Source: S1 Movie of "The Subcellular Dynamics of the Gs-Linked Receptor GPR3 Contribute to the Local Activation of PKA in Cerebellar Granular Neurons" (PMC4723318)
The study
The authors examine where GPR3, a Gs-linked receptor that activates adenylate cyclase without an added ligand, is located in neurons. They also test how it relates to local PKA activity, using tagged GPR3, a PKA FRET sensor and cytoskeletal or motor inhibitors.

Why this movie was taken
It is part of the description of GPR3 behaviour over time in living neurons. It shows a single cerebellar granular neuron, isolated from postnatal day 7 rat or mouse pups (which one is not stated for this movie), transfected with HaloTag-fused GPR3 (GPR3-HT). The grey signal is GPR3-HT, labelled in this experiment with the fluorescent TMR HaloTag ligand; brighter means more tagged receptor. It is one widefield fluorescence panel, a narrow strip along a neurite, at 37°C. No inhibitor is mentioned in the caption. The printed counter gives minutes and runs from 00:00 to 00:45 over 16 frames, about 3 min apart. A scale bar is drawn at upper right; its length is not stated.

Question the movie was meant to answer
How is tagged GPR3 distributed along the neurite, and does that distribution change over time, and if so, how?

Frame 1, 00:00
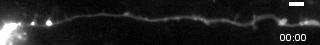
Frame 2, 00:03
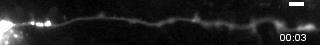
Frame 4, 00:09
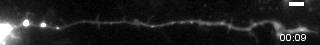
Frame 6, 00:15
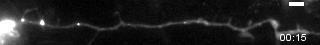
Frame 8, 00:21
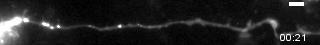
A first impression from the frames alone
A proximal holding site repeatedly fills, breaks up and fills again. Seen: an accumulation remains within a short stretch outside the soma for the whole movie, while its contents change. It is compact at 00:09 to 00:18, a chain at 00:21, large and round at 00:27, broken up at 00:30 to 00:33, and compact again by 00:39. Puncta appear farther out after the two main dispersals. This looks like batch dispatch rather than steady flow. Inference: it may be a proximal sorting or checkpoint zone, such as one near the axon initial segment, where endosomes queue before motors are engaged. The neurite is not identified as an axon and only two main cycles are seen.

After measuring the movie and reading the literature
Receptor cargo lingers near the cell body
In one young nerve cell, blobs of the receptor GPR3 gather and split at one place just outside the cell body in all 16 pictures, but another place farther out later holds as much, and the signal does not show cargo being sent out in batches.

Two limits come first. This is one neurite, and the tests that would settle the mechanism (fast imaging, photoactivation, organelle or axon markers) cannot be run. The one test of batch dispatch that could be run came out against it: of eight intervals when the site lost signal, three were matched by a distal gain of at least half the loss, and the correlations are near zero or have the wrong sign. One number leans the other way: the median distal gain was 735 in loss intervals and 190 in the others. A simulated dispatch was found reliably only at moderate noise, so a weak link remains possible.

The cluster itself is real. Bright GPR3 sits just outside the soma in 16 of 16 frames, and from frame 5 it keeps its place beside a fixed filopodium base. Its contents change: compact, then a chain, mostly displaced at frame 9, large and round at frame 10, split at frames 11-12, round again by frame 14. Signal swings about three-fold, with a saturated core and some late defocus. Persistence is strong with all frames (p=0.0007) but only p=0.03 and 0.07 when every second or third frame is used.

The site is not special. A second cluster at x 105-122 is bright in eight of nine frames from frame 8, ends brighter than the first, and persists under thinning. I suspected that such places lie under side processes; early side-process signal did not predict later dwelling (r=-0.06), so I withdraw that.

I favour ordinary stop-and-go transport with more than one pause place, at about 0.5. This is inference. The main rival is a Golgi or endosomal compartment in the proximal dilation of a young granule neuron, where actomyosin positions the Golgi. A checkpoint at an axon initial segment has no marker support.

The nearest opened paper shows lysosomes and peroxisomes stalling at local actin patches in dendrites; proximal-axon clusters have been induced with myosin-V. What is left is one neurite's description for GPR3. The source paper prints frames 1-8 as the Fig 4A control and counts immobile and bidirectional puncta; the passages I read describe no holding site. Its legend gives 20 min between strips and the movie clock 3; with a 10-um bar assumed, its speeds fit the clock.

Deciding test: one-second imaging with Golgi, Rab and actin markers, and photoactivation at both clusters.

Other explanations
1. Golgi or centrosome-associated compartment in the proximal dilation of a granule neuron's leading process, about 0.25. FOR: GPR3 overlaps Golgi and endosome markers, and a fixed cell in Fig 1A has a bright thick proximal neurite; Golgi enters this actomyosin-rich zone in migrating CGNs; soma-side signal falls from 96k to 60-72k. AGAINST: splits into spots about 10 px apart; no marker. 
2. AIS or pre-axonal checkpoint that queues and releases cargo (first reader), about 0.1. FOR: proximal position; cargo stalling in AIS actin hotspots is known; median distal gain is higher in loss intervals (735 v 190). AGAINST: 3 of 8 losses matched by distal gain; a second cluster downstream; no ankyrin-G, neurite not identified as axon, polarized sorting precedes AIS formation. 
3. Overexpression aggregate or lysosome, or separate spots blurred into one by saturation and defocus, about 0.15. FOR: saturated core, late local defocus, transfected tagged receptor. AGAINST: pieces separate and change position.

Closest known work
NEAREST, opened: PMC6669925 (passages): lysosomes and kinesin-driven peroxisomes pause at local actin patches in dendrites of hippocampal neurons; latrunculin raises the mobile fraction. Same: repeated stalling at local neurite places. Differs: actin labelled, fast imaging, mature dendrites, other cargo; no site just outside the soma. 
PMC5581344 (passages opened): forced myosin-V recruitment makes confined clusters of peroxisomes or Rab3 vesicles in proximal-axon actin hotspots, 92% of Rab3 clusters within ankyrin-G. Same: proximal clusters. Differs: induced motor; clusters largely immobile. 
PMC4289176 (passages opened): Golgi and cilium in the proximal leading process of migrating CGNs. Same cell type and place; other cargo. 
PMC4814528 (passages opened): review of pre-axonal and AIS sorting. 
PMC4723318 (source, opened): same data. 
LEFT AS NEW: only the description, in one neurite, that tagged GPR3 puncta gather and split repeatedly at a near-soma place and at a second place.

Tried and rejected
Batch dispatch: correlations at lag 0 and 1, three thresholds, event counts, simulated positive control: not supported, weak coupling not excluded. Side processes as stall points: early side signal failed to predict later dwelling (r=-0.06, p=0.57); my earlier suggestion is withdrawn. Uniqueness of the proximal site: rejected. Repeated frames: rejected. Whole-field drift as cause of persistence: rejected from frame 5 on. Background phase correlation was unreliable (up to 13 px), so the kink and filopodium were used. A strip for side-by-side matching to Fig 4A returned nothing; the match is by eye.

